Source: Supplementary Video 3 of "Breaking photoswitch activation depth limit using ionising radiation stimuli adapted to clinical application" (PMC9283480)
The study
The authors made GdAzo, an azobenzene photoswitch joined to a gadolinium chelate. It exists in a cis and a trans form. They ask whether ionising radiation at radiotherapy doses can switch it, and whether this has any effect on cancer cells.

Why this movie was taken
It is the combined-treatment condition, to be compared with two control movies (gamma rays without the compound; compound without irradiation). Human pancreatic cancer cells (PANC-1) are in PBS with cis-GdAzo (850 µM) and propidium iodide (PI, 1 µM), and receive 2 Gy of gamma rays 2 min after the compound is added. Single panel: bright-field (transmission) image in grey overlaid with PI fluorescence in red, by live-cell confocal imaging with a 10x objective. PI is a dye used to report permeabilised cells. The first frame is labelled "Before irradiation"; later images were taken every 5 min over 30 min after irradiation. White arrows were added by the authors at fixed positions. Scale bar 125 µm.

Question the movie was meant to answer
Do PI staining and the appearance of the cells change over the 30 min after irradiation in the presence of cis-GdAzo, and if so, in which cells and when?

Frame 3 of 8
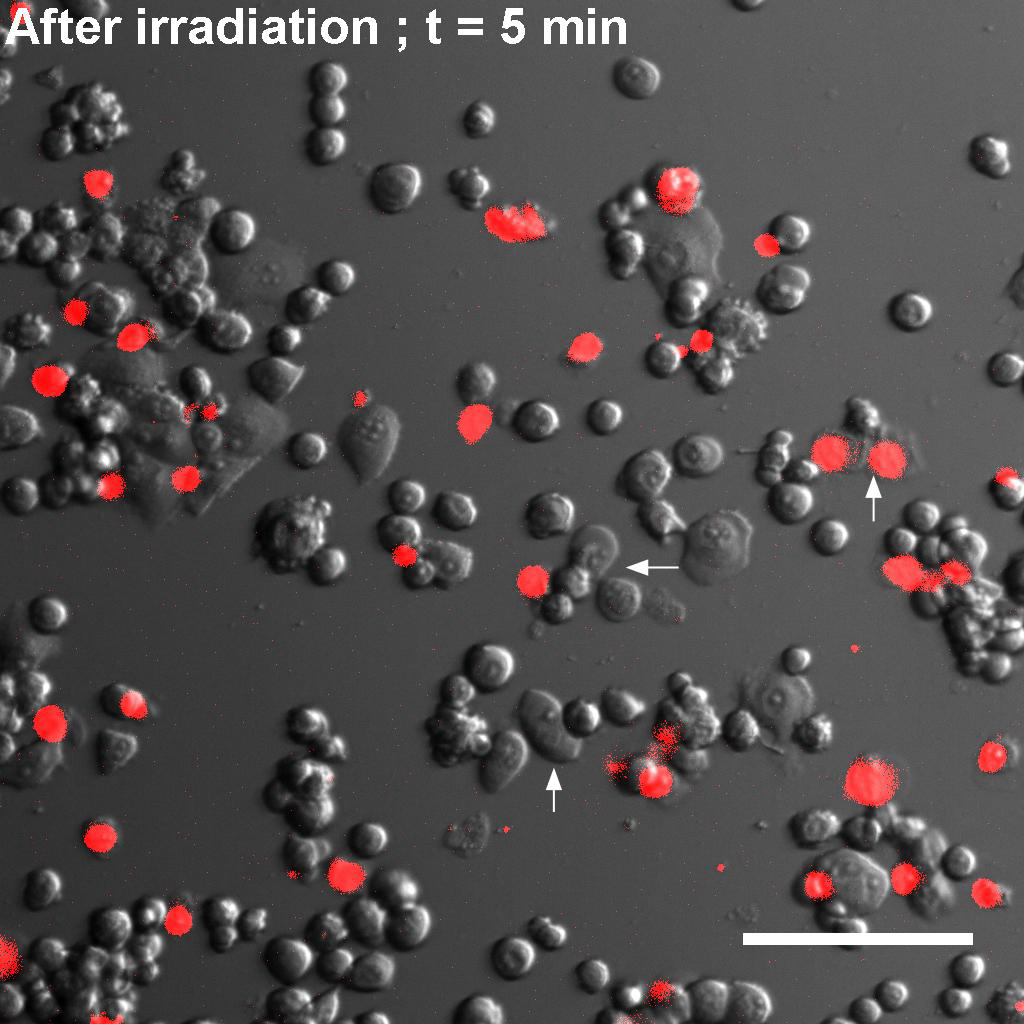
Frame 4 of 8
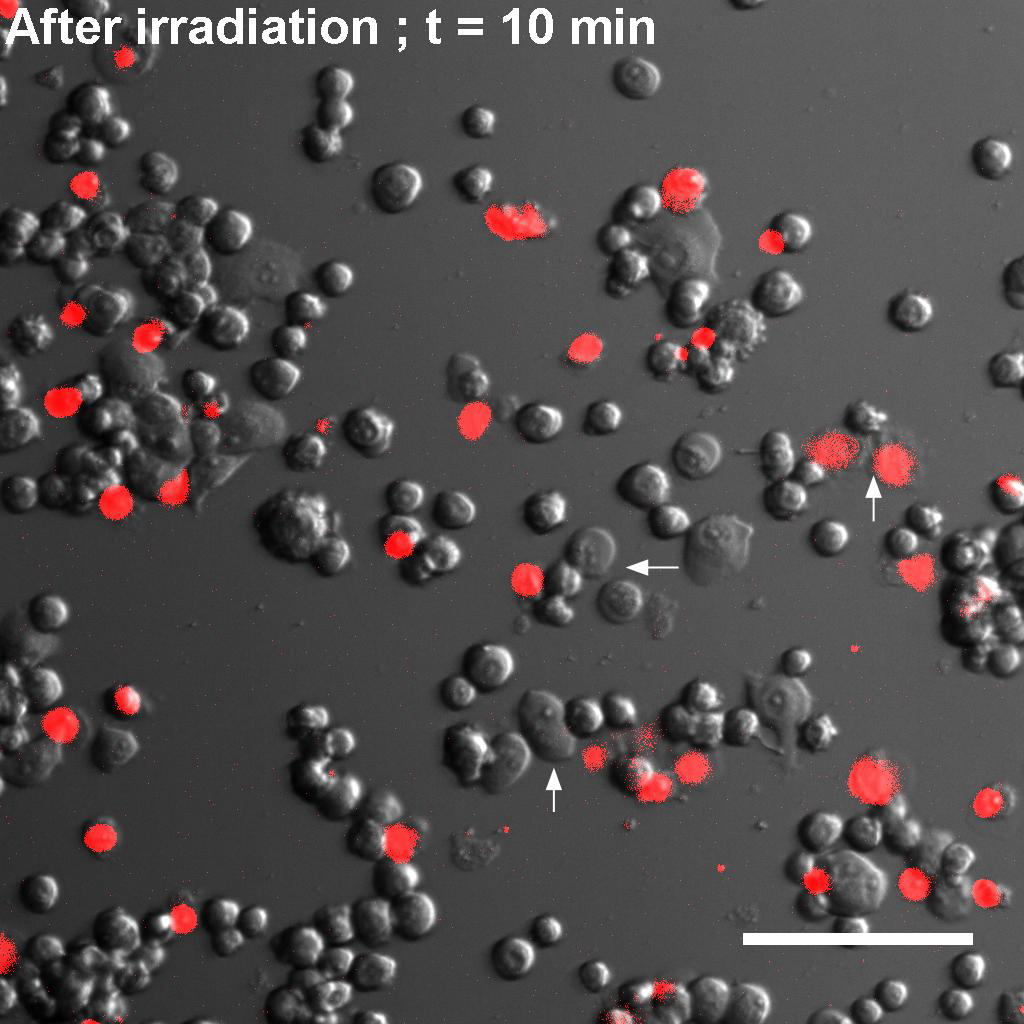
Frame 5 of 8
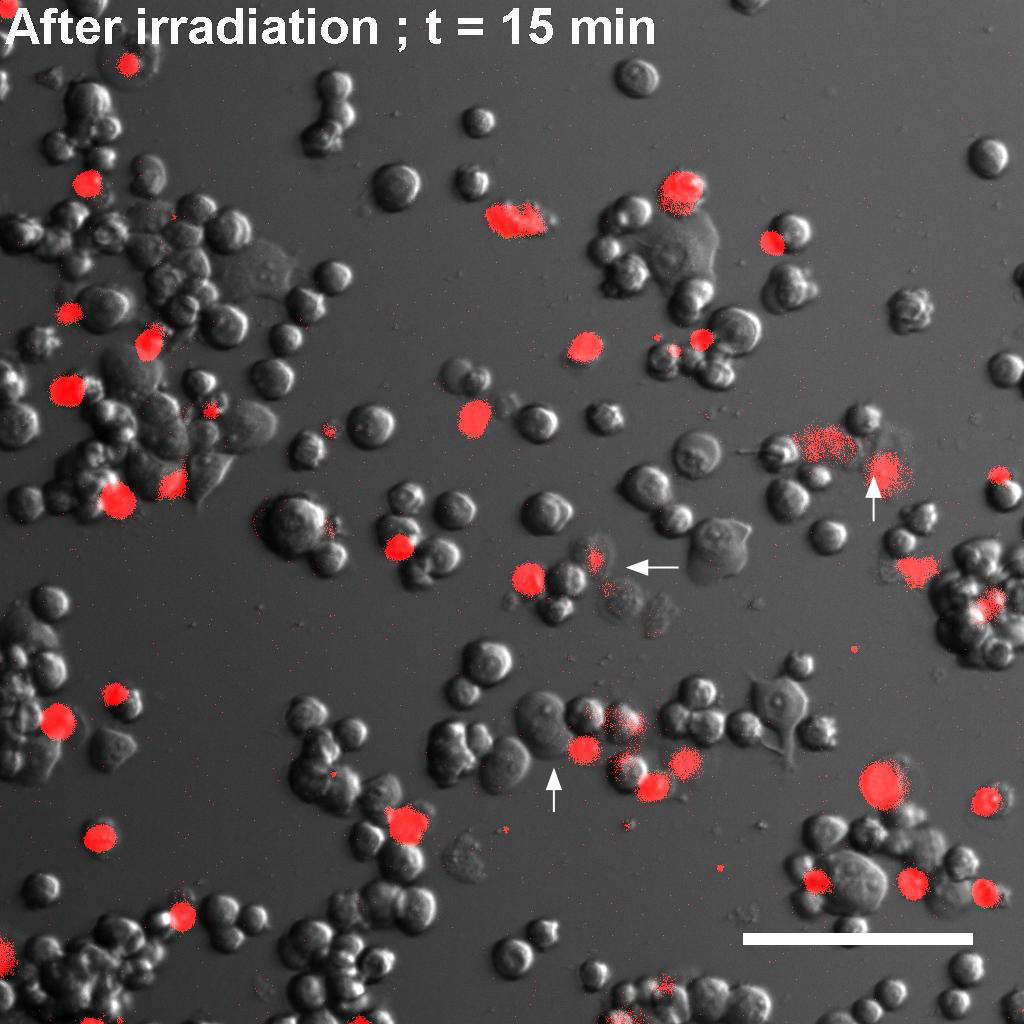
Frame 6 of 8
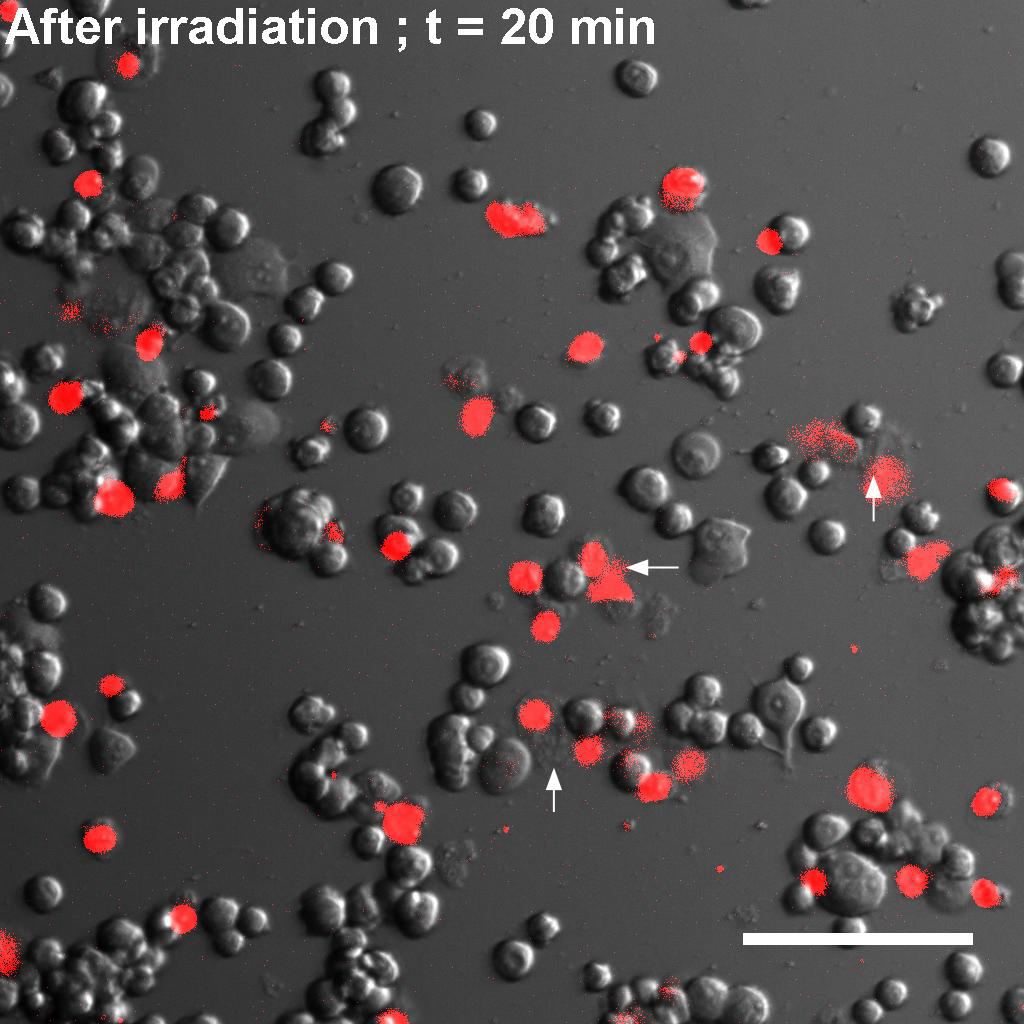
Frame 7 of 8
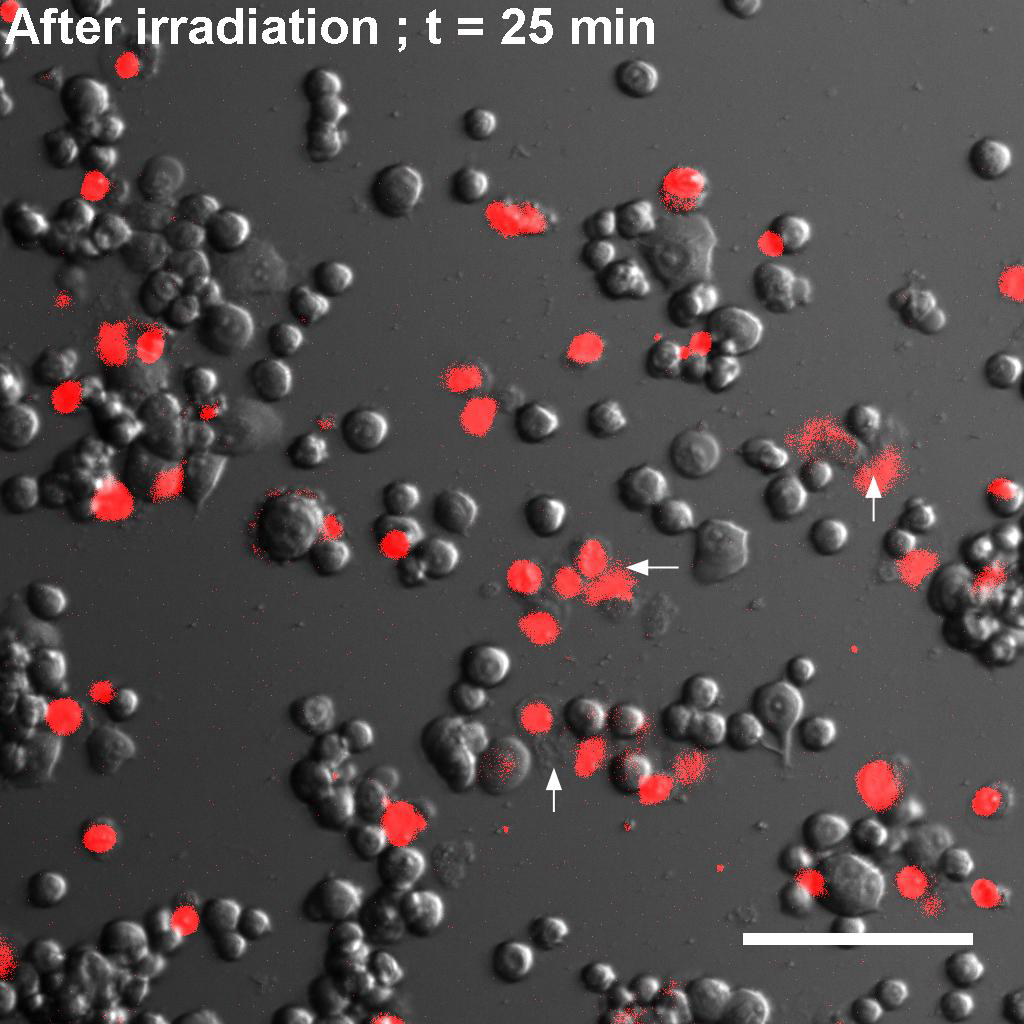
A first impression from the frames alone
Long-lived ghost remnants that never acquire a PI-stained nucleus. Seen: a pale, granular, cell-sized remnant appears below the left-arrow cell at 5 min and stays in nearly the same place until 30 min without a PI-filled nucleus, while two neighbours go from pale to strongly PI-positive. Another faint PI-negative remnant persists for several frames near the lower arrow. Known: a permeable cell that retains its DNA should bind PI. Inference: these may be cytoplasts or membrane remnants that lost the nucleus, cells whose DNA dispersed before PI could mark it, or cells paled by swelling that stay impermeable to PI. If they were whole cells, PI counts would miss some deaths. The notes treat paling as a step before PI staining; these remnants suggest it sometimes has another endpoint.

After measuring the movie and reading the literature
Unstained pale patches are probably lysis debris
Two pale patches that never take up the death dye appear on glass that was empty one image earlier, so they did not fade in place; they are probably nucleus-free debris from burst cells, although neither their origin nor their lack of DNA could be tested.

What could not be tested comes first. The file has no DNA or membrane counterstain, no z-stack and one image per 5 min, so whether the pale patches contain DNA, and what produced them, stays open. A check of my earlier claim that a stained body and a pale patch move together failed between frames 2 and 3, and I have dropped it.

The observation stands. Two pale, granular, roughly cell-sized patches near the left and lower arrows show no PI-filled nucleus in any frame (2 of 2). A 20 px disc holds no pixel above red 40 on either, against 836-948 on a stained nucleus. A few red specks do lie on both, and the red display is clipped, so dim PI remains possible.

The reader's inference that paling 'sometimes has another endpoint' is not supported. Both patches appear on substrate that was empty one frame earlier, and the lower one then moves about 26 µm in one interval while fixed specks stay put. They did not pale in place. All five arrowed-cell boxes gain PI and none ends as an unstained ghost, although identity is uncertain for the two upper cells between frames 1 and 2, and red may spill between the adjoining left boxes.

One of the reader's options, nucleus-free cytoplasm, has one clear precedent here: the lower-arrow cell is whole at 15 min and by 20 min is a compact stained body beside a pale, unstained patch. That the two remnants are the same kind of debris is inference. They may have drifted in or been shed: one touches a round cell when first seen, the other appears below a cell that has just blebbed. Neighbour area did not decide it.

No link to radiation or compound can be claimed. The controls show only a small clump and strings by eye, and two detectors failed as counters.

The paper reports collapse of some cells, marks it with the arrows and draws fragments (Fig. 7l), without describing unstained remnants. Its count rests on pre-irradiation cell numbers and red particles, so later unstained debris does not enlarge the denominator. Detergent lysis leaving nuclei and separate cytoplasmic debris is published (PMC10120145), as is debris persisting after surfactant lysis (PMC3977816). The remnants are real, probably ordinary, and too few to carry more.

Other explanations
Whole lysed cells whose DNA dispersed or never stained (12%). For: B has a rim and inner granules; some stained nuclei become diffuse. Against: those nuclei still show PI; 0 of 5 arrowed cells do this.
Stained nucleus out of plane or under the display floor (8%). For: single plane, clipped overlay, few specks. Against: no red haze.
Swollen cells still impermeable to PI (5%). Against: irregular outline, no visible nucleus, no cell there beforehand.
Precipitate or unrelated debris (5%). For: floating objects occur in all three movies. Against: cell-like size and granularity.
Within the best explanation, drift-in and shedding are not separated. For shedding: A touches a round cell in frame 3, and B appears below a cell that turns from round to strongly blebbed between frames 1 and 2. Neighbour areas were inconclusive: B's neighbour does not shrink from frame 1 to 2 (5617, 5850 px) and A's merges with other objects (2320 to 3778 px).

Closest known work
Nearest: PMC10120145 (opened). Triton X-100 at 0.1-1% strips cytoplasm from attached HUVEC, leaving intact nuclei in place and suspended particles that are mainly cytoplasmic debris. Same: membrane solubilisation separates nuclei from cytoplasmic debris. Differs: cell type, agent, no PI scoring of debris. Left as new: only two unexplained PI-free patches with this compound, no new principle.
PMC3977816 (opened): surfactant causes sudden protein leak in CHL cells, with debris staying in place; CARS imaging, no PI in the passages read.
PMC6980413 (opened): trypan blue ruptures dead Jurkat cells into faint, under-counted objects; unlike here, those are PI-positive and keep nuclei.

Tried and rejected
Went against my reading or failed: (1) template match did not confirm co-movement of the stained body and pale patch from frame 2 to 3; the 20.6-22.4 µm separations in a check used windows I had placed by eye, so they are not independent evidence. (2) Frame 1 texture at A's site was 8.0, not background. (3) Neighbour areas did not show where A or B came from. (4) The first detector missed A; the second, made to find new objects on empty ground, found both A and B but returned 97 (main), 40 (Video 1) and at least 40 listed for Video 2 (header 137), mostly moved cell edges, so it does not separate treatment from control. (5) Red specks on A and B. (6) Remnant texture in a check overlaps intact-cell texture; not used. (7) Two of three 'background' discs in a check fell on cells; not used. (8) Local red-noise percentiles in a check were all zero; uninformative. (9) Literature searches on nuclear expulsion and PI-negative corpses found nothing closer.

